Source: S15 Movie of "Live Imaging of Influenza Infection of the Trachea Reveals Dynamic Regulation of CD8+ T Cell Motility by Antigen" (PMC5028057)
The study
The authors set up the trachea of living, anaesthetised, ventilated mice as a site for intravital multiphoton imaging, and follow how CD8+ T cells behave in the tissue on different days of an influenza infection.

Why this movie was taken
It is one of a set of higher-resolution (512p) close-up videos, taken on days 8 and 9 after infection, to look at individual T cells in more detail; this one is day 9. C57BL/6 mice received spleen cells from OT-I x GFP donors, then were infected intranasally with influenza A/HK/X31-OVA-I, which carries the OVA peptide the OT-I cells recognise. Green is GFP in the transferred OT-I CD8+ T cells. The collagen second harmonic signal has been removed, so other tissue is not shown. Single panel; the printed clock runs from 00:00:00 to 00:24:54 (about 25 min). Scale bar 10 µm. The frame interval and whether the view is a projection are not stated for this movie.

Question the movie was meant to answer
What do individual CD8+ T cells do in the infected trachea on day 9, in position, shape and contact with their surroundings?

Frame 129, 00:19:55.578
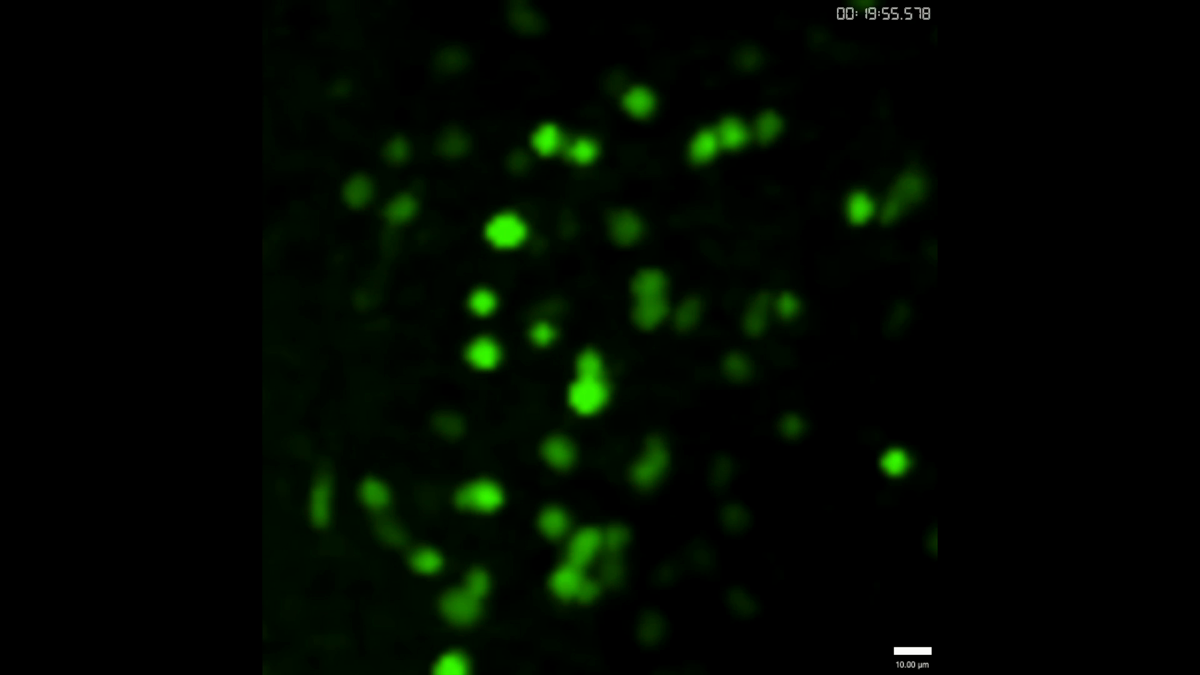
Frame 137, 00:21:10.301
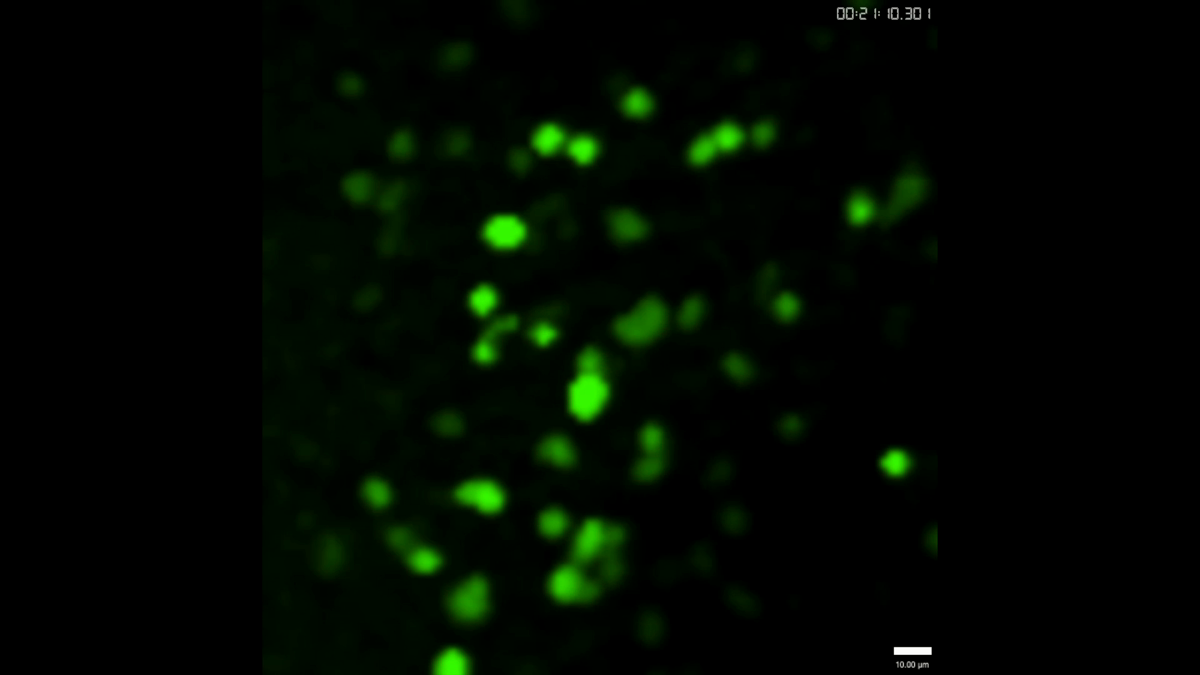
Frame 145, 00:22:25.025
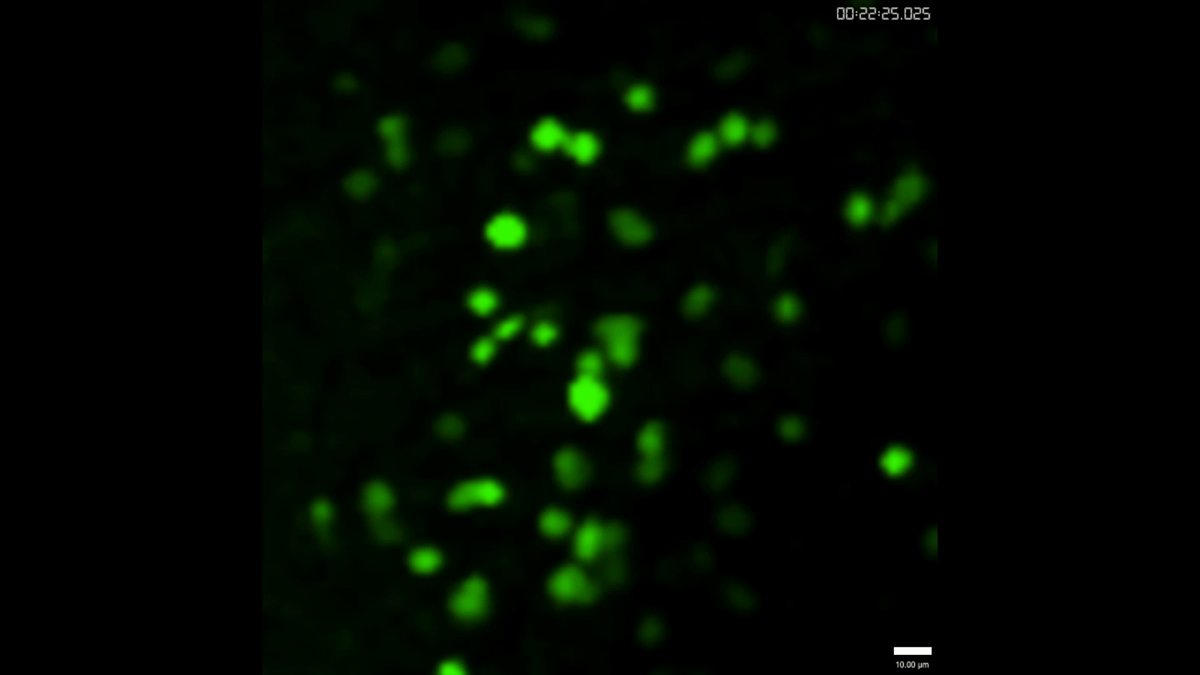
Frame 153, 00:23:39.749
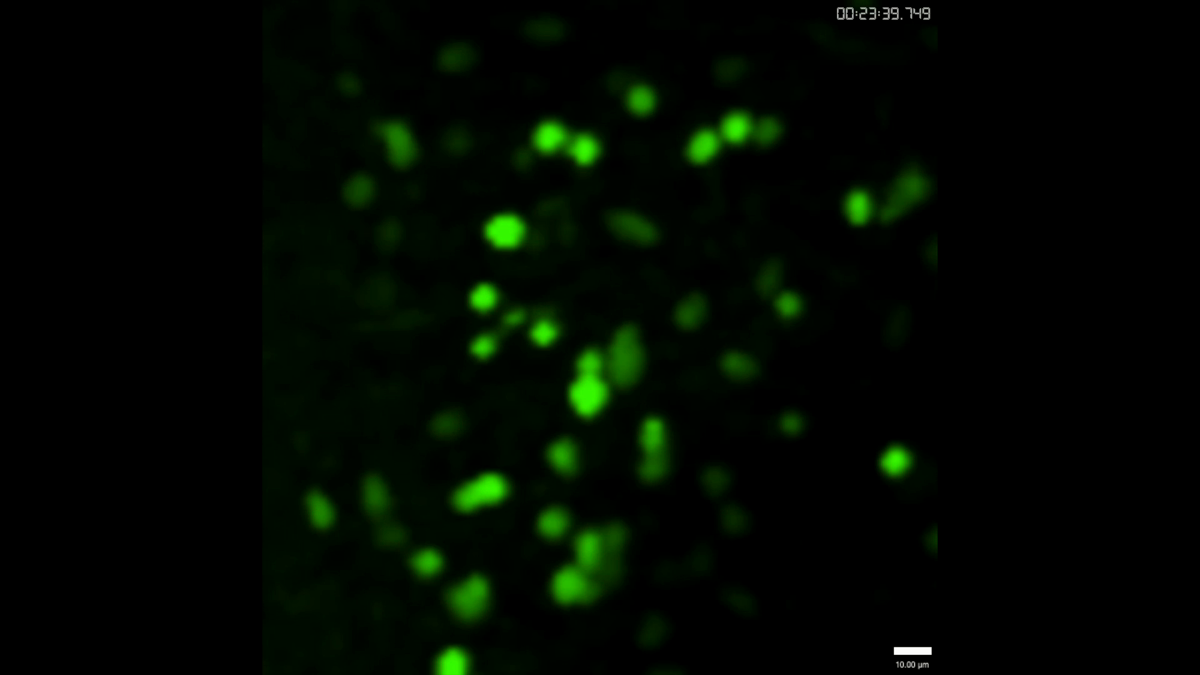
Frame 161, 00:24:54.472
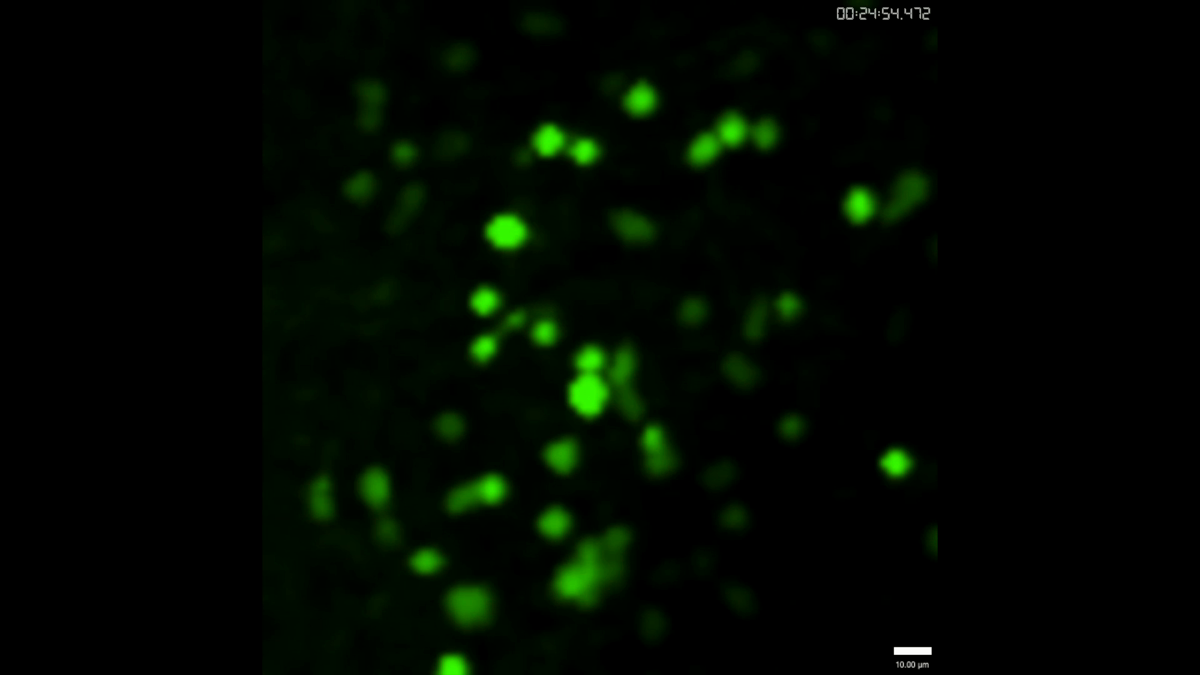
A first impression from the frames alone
A long-static round T cell sends out a thin arm and shares its signal between two bodies joined by a narrow bridge. In the frames the cell is round until 19:55. At 21:10 it has a shrunken body with a curved arm. At 22:25 it is two similar bright bodies joined by a neck, and the link persists to 24:54 while the outer body dims. Combined signal at 22:25 was judged close to that of the original cell, so its contents were probably redistributed. From established knowledge, an hourglass shape fits a cell squeezing through a tight pore, and two equal linked bodies fit late cytokinesis. The thin, unequal shapes and the curved arm that came first lean toward squeezing (inference). Division of an effector cell in tissue on day 9 would matter, and so would sudden release of an anchored cell.

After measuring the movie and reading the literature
A stationary T cell extends a club-shaped arm
In the infected windpipe, one killer T cell that had stayed round for 20 minutes suddenly shrank as a curved arm and then a second blob appeared beside it, most simply because part of the cell flowed out, although two cells lying one above the other cannot be ruled out.

This is one event in one cell: 1 of 14 static round tracks in this movie, 0 of 14 in the three other close-up movies, seen at four time points. The tests that would settle it, a depth stack, a nuclear marker and the collagen channel, cannot be run on this file.

The change itself is real. For 20 minutes the cell is round, bright and about 9 um across, though it shifts a little more than its neighbours. Between 19:55 and 21:10 it shrinks abruptly and a curved arm appears. At 22:25 the arm has become an oval body about as bright as the remainder; from 23:40 that outer body is about half as bright.

The remaining body keeps 56% of its earlier signal, lower than at any of 17 earlier time points, and narrows from 6-8 um to about 5 um, while the upper neighbour stays at 98%. The arm and lobe hold 26-42% of the pair's signal. The total never rises, so a new cell arriving beside an intact one is unlikely. But conservation is only rough: the mean total is 82% of before, two of four values fall below every earlier one, and most earlier images are clipped.

The 'narrow bridge' is not shown. It is as wide as the outer lobe, and two blurred blobs reproduce most of the later neck; only the 21:10 arm needs a continuous connection. So the shape gives no support for a tight pore. Similar-sized bodies, which would suggest division, occur at one time point of four.

The likeliest reading is a club-ended protrusion from an arrested cell, at about even odds. The main rival is two cells overlapping in depth, one of which left. The object was brighter than its small neighbours, its earlier shape had a preferred axis, another bright cell slowly gains a second body, and in another day-9 recording T cells lie several layers deep. Against it, both neighbours show as strong a preferred axis, that axis is not the arm's direction, and the new part began as a thin arm. Division and death remain weaker options.

The source paper's legend already describes this movie's cells as arrested but 'actively reaching out', and no figure plots cell shape. A related influenza study saw division in the lymph node. What is left as new is a measurement of a single example.

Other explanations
1. Two T cells overlapping in depth, one crawling off (about 30%). For: round object 141 k against 50 and 90 k for small neighbours at 19:55; each later part is like a small cell; two-blob fits improve some earlier time points (f113 error 5.9 to 4.6); the earlier shape has a preferred axis (coherence 0.66; random 95th percentile 0.47); another bright cell slowly gains a second body; in another day-9 recording T cells lie several layers deep. Against: both neighbours have coherence as high (0.66, 0.86), so the axis may be a scan or motion effect; that axis is not the arm's direction; an equally large round cell exists (227 k); the new part begins as a thin arm. My earlier argument that a changing axis speaks against a pair failed this test and is withdrawn.
2. Late cytokinesis (about 9%). For: a large round cell, then two similar bodies. Against: similar at 1 of 4 time points only; thin curved arm first; lobe fades; no nuclear marker.
3. Death or blebbing (about 8%). For: rounding, shrinkage, about 18% signal loss; the authors report massive apoptosis between days 8 and 9, though they argue the remaining day-9 cells are viable. Against: smooth lobes, body still bright.
4. A new cell arriving beside an intact one (about 4%). Against: simultaneous shrinkage with no rise in total.
5. Focus or display artefact (about 1%). Against: steady neighbours 14-17 um away; four time points agree.

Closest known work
PMC5028057 (source; opened): nearest; same movie and general behaviour, arrested cells reaching out. Left as new: only the measurement of one event, which is not a new kind of behaviour.
PMC3606384 (passages opened): two-photon imaging of GFP CD8 T cells in influenza-infected lung and draining node; division frequent on day 3 and rare on day 8, in the node; the passages read describe none in lung tissue. Differs in site and in having observed divisions.
PMC3063765 (not opened; opening of abstract only): effector CD8 T cells at Listeria foci in spleen; different tissue.
PMC5033459 (not opened; opening of abstract only): skin division imaged with H2B-GFP, the kind of marker needed here.
No searched title or abstract described this exact event.

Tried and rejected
Repeated frames as independent evidence: rejected. Focus drift: rejected, neighbours steady. Narrow bridge: not resolved against a two-blob model. Newly arrived cell: unlikely, no rise in total. Stacked pair: the test of a fixed earlier axis came out against my first argument, but neighbours show the same, so undecided. Similar events elsewhere: detector found the known case, otherwise only passing or neighbouring cells. Literature searches on squeezing, division and fragmentation gave no closer match.

